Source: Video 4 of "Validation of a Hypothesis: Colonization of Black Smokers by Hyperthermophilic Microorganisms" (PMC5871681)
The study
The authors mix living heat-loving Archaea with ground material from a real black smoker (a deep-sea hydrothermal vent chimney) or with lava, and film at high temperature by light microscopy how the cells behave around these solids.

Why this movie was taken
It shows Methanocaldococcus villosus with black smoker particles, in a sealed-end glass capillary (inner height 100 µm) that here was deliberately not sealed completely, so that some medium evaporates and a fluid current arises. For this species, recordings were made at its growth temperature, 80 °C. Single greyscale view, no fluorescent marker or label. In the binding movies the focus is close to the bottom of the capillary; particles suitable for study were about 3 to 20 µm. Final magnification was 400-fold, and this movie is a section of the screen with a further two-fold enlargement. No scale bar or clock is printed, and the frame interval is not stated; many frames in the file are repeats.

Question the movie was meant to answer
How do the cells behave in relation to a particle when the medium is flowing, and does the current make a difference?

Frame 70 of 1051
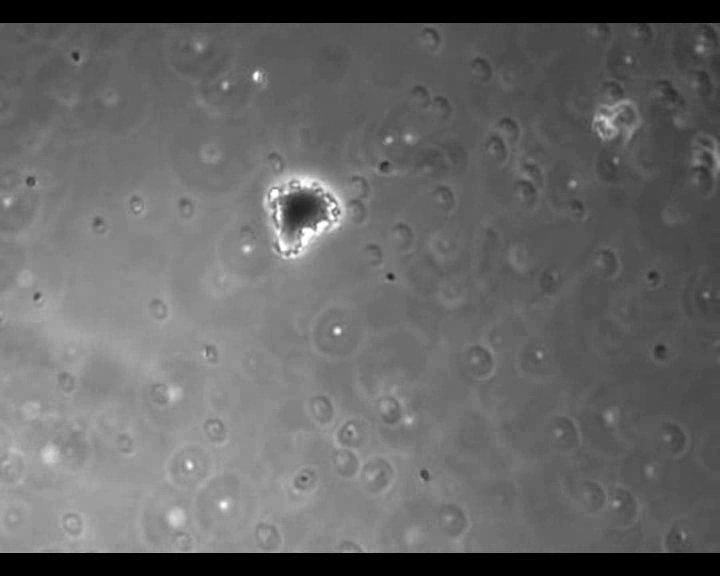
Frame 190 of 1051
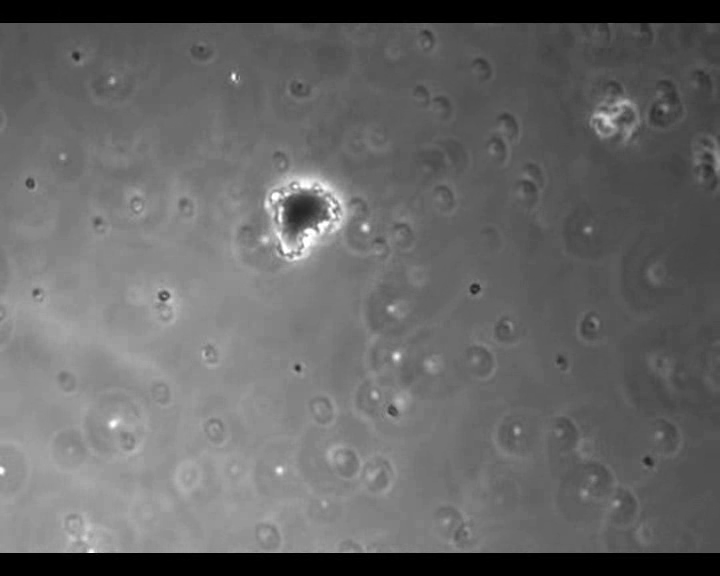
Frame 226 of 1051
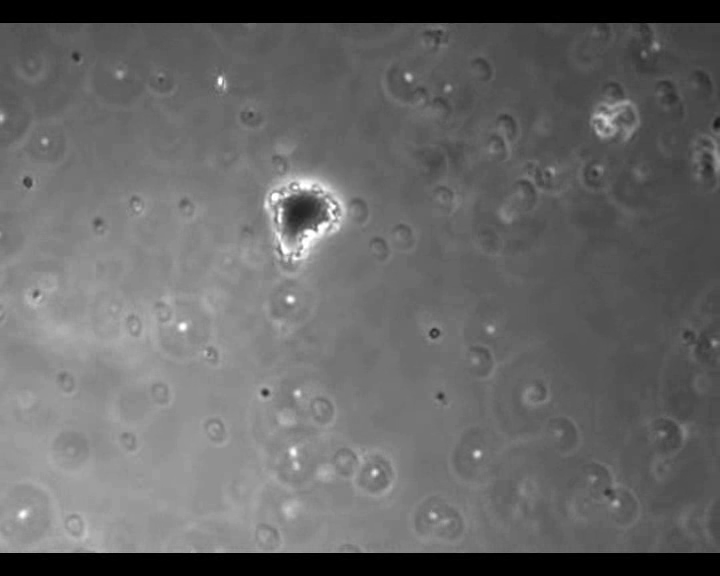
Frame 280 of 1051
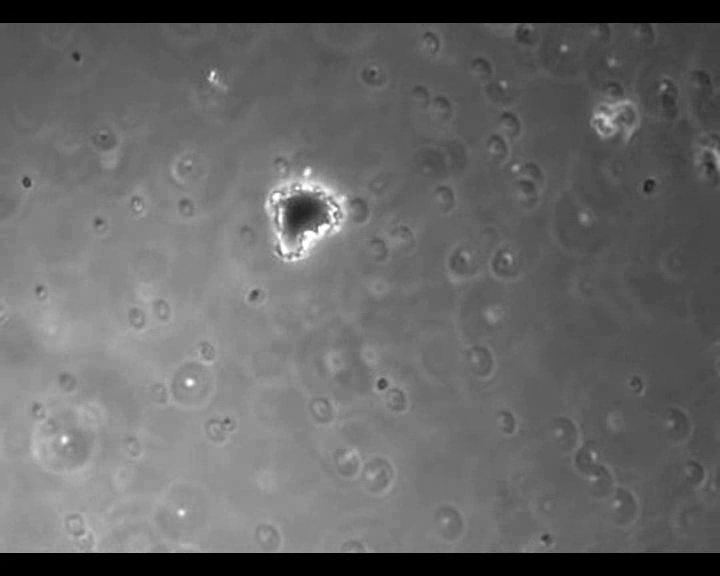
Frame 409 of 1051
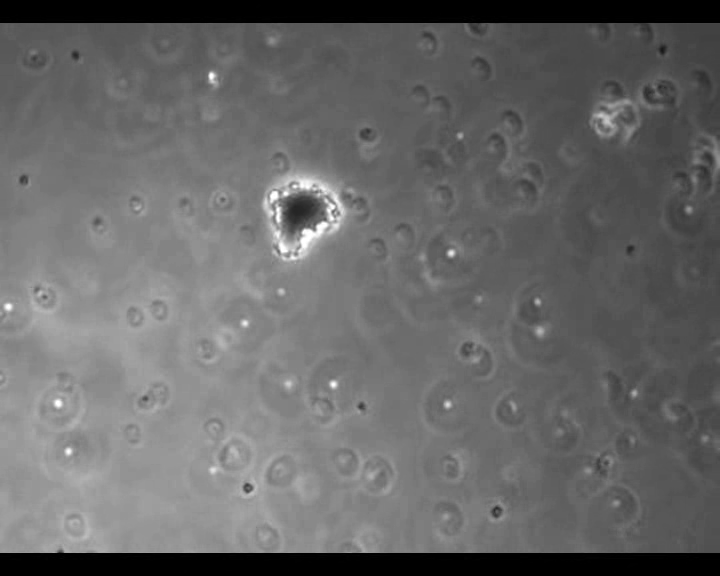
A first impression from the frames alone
The ring nearest the mineral appears to move with it, while rings farther away stay fixed. Seen: in the close-ups the particle shifts slowly by about a cell width, partly up-current. The remaining ring at its upstream flank appears to shift the same way by a similar amount, keeping its gap. The inner ring of the nearby pair and the rings on the other side stay put. Inference: this cell may be linked to the mineral across a gap, probably by archaella, rather than held only by the glass. It could be pulled or pushed by the mineral, or it could be helping to pull it. Such a cell would be missed if only rim beads are counted as bound. The shift is small, so the phase halo could bias its apparent position.

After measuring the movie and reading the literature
Cell beside grain creeps its own way
A cell held beside a black-smoker grain does shift by a similar distance, but in a different direction and without following the grain's two retreats, so a lasting tie is unlikely, although a weak or brief link in the first half of this one movie is not ruled out.

This rests on one ring and one particle in one movie. No filament is visible, and no other movie gave a usable repeat (0 of 4 opened).

The first reader saw an out-of-focus, ring-shaped cell on the up-current flank of a black-smoker particle shift by about the same amount as the particle, and proposed a link by archaella. I tracked both, with about 25 other objects, after removing a field drift of about 1 px.

The movement is real: (+12.7,-6.1) px for the ring, about (+8.5,+4.5) px for the particle. Most objects were still, but 8 of 22 that kept lock shifted more than 3 px, some over 200 px away. The directions differ: the ring went 14 px up-current and 4 across, the particle 3 up-current and 9-10 across. The particle backed up twice; the ring followed 0 of 2 times. The gap was not kept, and the inner ring that the reader called static stepped about 8 px in frames 121-181.

One result goes against complete independence. In frames 1-523 small steps along the current agree (r 0.68), and 0 of 24 other locked objects match that; in frames 121-523 it is 0.52, again 0 of 24. The outer arc of the ring, less exposed to the halo, gives 0.56 and 0.33. In the second half the agreement is gone (0.14; arc -0.07).

Synthetic rings show what this can mean. At sites with usable lock, a ring riding with the particle gave at least 0.99, and one taking only half of the particle's motion at least 0.97 in the first half. Uncoupled rings beside the halo reached up to 0.50. The real 0.68 therefore lies above what the halo gave and well below half coupling: a firm lasting tie is out, a weak or brief one is possible (12%).

The best reading is a cell that creeps largely by itself next to a rocking particle (about 80%). That it is held by the glass and that its appendages slip is untested. The paper cites this movie only for binding in a current, and none of its three figures shows it. Flagella of this species are known to adhere to surfaces and cells; slow creep of attached cells is known in another hot-living archaeon and, up-current, in a bacterium. What remains new is small: one neighbour's shift should not be counted as binding.

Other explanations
1. Lasting firm link (archaella) through frame 1051: about 3%. Against: 0 of 2 retreats followed, opposite y motion, half coupling would give r of at least 0.86 at usable sites but the second half gives 0.14.

2. Weak or brief link, contact or push in the first half (frames 1-523), later lost: about 12%. For: r 0.68, and 0.52 after frame 121, 0 of 24 others equal; both shift about 3 px up-current in frames 13-103. Against: the retreat in frames 345-440 lies inside this half and was not followed; half coupling would give 0.97 or more; the outer arc gives only 0.33 after frame 121.

3. Halo bias: about 3% as the whole cause of the net movement (outer arc alone moves (+13.2,-4.8)), but a likely contributor to the early correlation.

4. Shared flow disturbance: measured speed did not change over frames 1-105, and m, p, d moved down-current while ring and particle moved up-current; no direct support.

5. Stage drift: excluded, subtracted.

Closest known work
Nearest, opened: PMC5871681 (source): same movie; cells near, binding to and moving solids. Left as new: only that one neighbouring cell shifts largely independently of the particle, which is a minor detail.

PMC3709152 (opened): M. villosus flagella adhere to abiotic surfaces and form cell contacts; makes a link plausible, shows none.

PMC4263178 (opened): archaeal flagella in adhesion and cell-cell connections, P. furiosus and M. villosus.

PMC11178785 (opened): slow twitching of surface-attached Sulfolobus acidocaldarius at 75 C by retractable pili; different species and organelle.

PMC12393216 (opened): up-current creep of rod-shaped Thermus thermophilus by type IV pili; population result. Here only 2 near rings (the flank ring and the inner ring) moved more than 3 px up-current.

PMC5491521 (abstract only): bacteria held by reversibly detaching tethers.

PMC3298134: tried, not in the open collection.

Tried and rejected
My first statement that the correlation came from one early event (frames 1-120) is withdrawn: it is still 0.52 in frames 121-523. My first statement that the halo cannot make correlation is narrowed: uncoupled synthetic rings reached 0.50. Level correlations rejected: slow drifts correlate by chance (ring x +0.83, y -0.82). Circular shifts alone are a weak null because motion is concentrated early, so other objects and synthetic rings were used. Objects that lost lock (ring above the particle, d, f, g, j, n) were left out of counts; the outer ring's track after about frame 961 was not used. Flow speed at frame 677 (12 px) is probably a repeated-frame or peak-picking fault. Movie 3 failed as a coupling test twice.

